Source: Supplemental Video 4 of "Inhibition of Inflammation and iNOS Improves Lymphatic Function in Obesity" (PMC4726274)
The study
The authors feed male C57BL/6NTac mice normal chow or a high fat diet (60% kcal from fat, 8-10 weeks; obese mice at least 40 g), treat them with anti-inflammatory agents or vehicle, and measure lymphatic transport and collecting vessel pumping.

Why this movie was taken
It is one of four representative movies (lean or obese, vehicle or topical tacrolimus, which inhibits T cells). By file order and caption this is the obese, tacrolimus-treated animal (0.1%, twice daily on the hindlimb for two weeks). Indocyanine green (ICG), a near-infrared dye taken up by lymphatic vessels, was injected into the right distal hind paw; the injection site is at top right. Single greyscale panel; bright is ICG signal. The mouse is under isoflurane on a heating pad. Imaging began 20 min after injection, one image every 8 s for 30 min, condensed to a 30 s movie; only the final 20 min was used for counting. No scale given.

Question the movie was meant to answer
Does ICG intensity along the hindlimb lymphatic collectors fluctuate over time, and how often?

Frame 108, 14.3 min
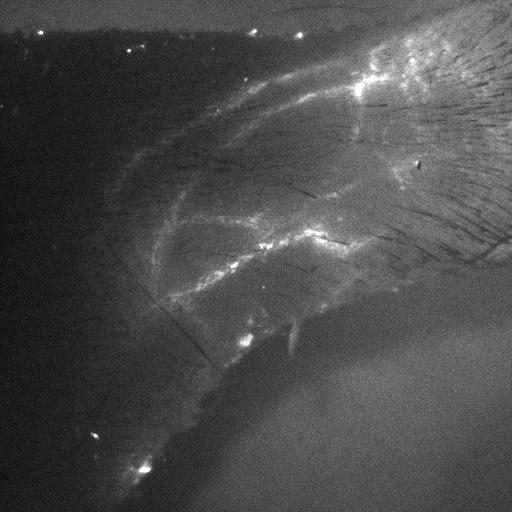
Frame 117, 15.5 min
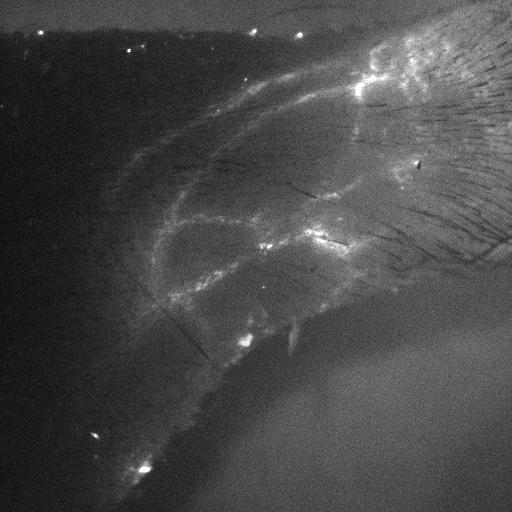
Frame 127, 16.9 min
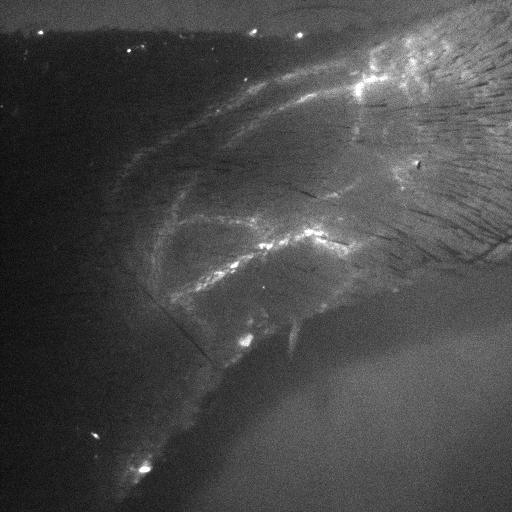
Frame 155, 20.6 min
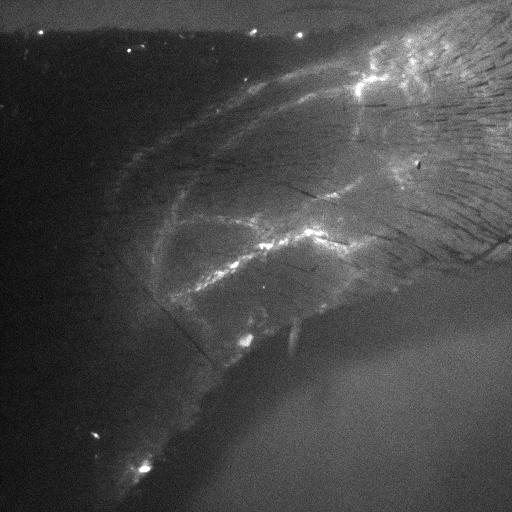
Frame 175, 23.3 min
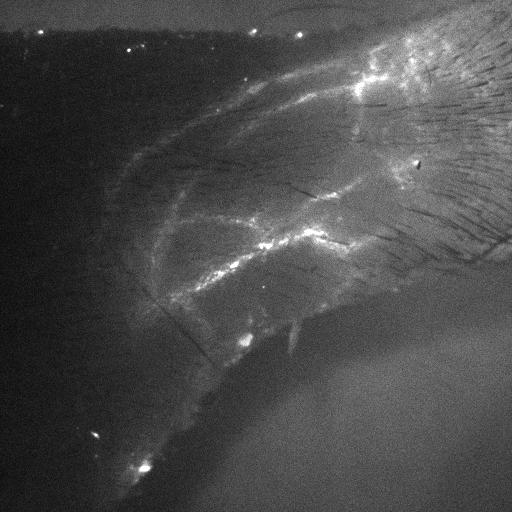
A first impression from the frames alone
A new drainage route seems to be recruited and may feed the irregular collector as its pumping stops. Seen: the isolated segment is a few faint beads at the start, becomes a longer line from about 14 to 15 min, and is bright from about 19 min. In late close-ups (about 26.4 to 29.1 min) a faint line extends from it toward the looping branch's far end and the junction, and its other end points to a dye patch nearer the paw. The irregular collector changes to sustained filling at about 17 min, soon after this segment begins to fill. Inference: a tributary, perhaps draining the patch of initial lymphatics, opens or fills and adds inflow at the junction, so the vessel beyond stays replenished. The notes describe both changes but do not connect them. The timing is only correlation, and the faint link is close to background.

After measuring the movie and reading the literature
Faint lymph side branch fills as pumping stops
In one obese, tacrolimus-treated mouse, a faint lymph vessel already visible at the start filled with dye late in the movie and its emptying matched brightening at a nearby fork, but the neighbouring vessel's filling and loss of pumping had started at about the same time or earlier, so the branch is probably not their cause.

First, what is missing: dye passage, its direction and any causal effect on the collector are untested. They need faster imaging and occlusion of the segment. Everything below is from one animal.

The first reader saw the segment correctly. After drift correction its signal over local background stays near 14 grey levels until about 13.5 min and then triples to 42. The faint link is real: late-minus-mid images show a line from the segment to the fork where the looping branch meets the junction arm, with contrast 5.8±0.4 against 1.3±0.25. Both are faintly present in frames 1-50, so an existing vessel fills.

From 20 min, segment emptying coincides with brightening at the fork: the tip rises in 15 of 16 drops, the collector in 7 and control skin in 6. Across 1,600 image blocks, all eight with r<-0.45 lie at the fork, and both halves of the period agree (r=-0.52 and -0.71). Exchange of dye is the simplest inference. Against it, the upper link rises in only 7 of 16 drops, and a spot just off the link responds as well as the tip (15 of 16), so the route is not traced pulse by pulse; two neighbours contracting alternately remain possible.

The proposed consequence is not supported. The junction arm brightened 5.7 min (4.4-7.1) before the segment; the collector's onset cannot be separated from the segment's (0.7 min, -0.9 to 2.4); the link followed the segment by 3.3 min. Junction-arm emptying was already slower after 8 min and ended at 16.9 min. The stop is genuine, since unsaturated pixels also go quiet. The segment looks like a participant in late filling, through a late bolus or damming, which I cannot separate. Nor is its pumping clearly new: it fluctuated by 8% of brightness early and 11-13% late. The patch is not shown to be its source: it brightened later and does not share its pulses.

Of five other movies opened, none shows the whole sequence; in one (Video 3, obese vehicle) a side branch dark until 22 min fills in pulses. Two were not opened.

The paper counts contractions only; Figs 3, 4, 7, 8 and the supplement show no side branch or arrest. The nearest opened paper reports redirection into pre-existing collaterals days after node removal (PMC4149501). What is left as new is a spontaneous, minute-scale case in one mouse.

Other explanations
(These overlap; probabilities need not sum to 1.) (1) Back-up: a failing collector raises outflow resistance and dye dams into fork, link and segment. For: 20% rise order west arm, collector, segment, patch, link; pumping slows before the segment rises. Against: the segment starts 3.3 min before the link that lies between it and the fork. 0.35. (2) A late dye bolus from paw skin reaches several routes. For: segment, far-east line and patch begin at about 13-16 min. Against: patch starts after the segment it should feed. 0.45. (3) Inflow from the segment keeps the collector full and inhibits pumping. Against: timing and no pulse transfer. 0.12. (4) Independent alternating contraction of segment and tip, without dye exchange. For: upper link shows no transit (7 of 16). Against: locking in 15 of 16 drops after the tip's large contractions have ended. 0.2. (5) Optical artefact. Illumination steps exist (control skin) but are removed by local background or common mode; drift under 0.3 px after frame 49; segment clipping 0.5% or less; scatter would give positive, not negative, correlation. 0.04.

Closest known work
PMC4149501 (opened, passages) is the nearest: after popliteal node removal, mouse hindlimb lymph is redirected into pre-existing collaterals by day 2, attributed to raised outflow resistance. Same: pre-existing side vessels become visible when the main route fails. Differs: surgery and days. Left as new: filling within minutes without surgery while a collector stops, with alternation at the fork, in one animal. PMC3744037 (opened, passages): parallel rat-tail collectors fill at different times and differ in function; ICG lowers function at later weeks. Same: delayed second vessel. Differs: no coupling to a stopping collector in the passages read. PMC5935665 (opened, passages): mouse hindlimb collecting systems and their connections; anatomy only. PMC3979858 (opened, passages): fewer contractions on high fat diet; no branch filling in passages read. PMC12148206, PMC5147819 (abstract openings only): pressure, shear and coordination of lymphatic pumping.

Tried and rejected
Clipping as the reason the collector looks still: rejected with unsaturated pixels. Motion as the source of segment pulses: rejected. Pulse transfer to collector: 7 of 16, none found, while the same test finds the tip at 15 of 16. Newly started segment pumping: mostly rejected, modulation only 8% to 11-13%. Early link correlation with the west arm was not used as proof of connection, as scattered light makes a halo about 40 px wide. The patch-segment gap hinge (8.8 min) was not used: a few grey levels. Coupling of segment to patch: none (r=0.11, p=0.72), so the upstream source is not shown.

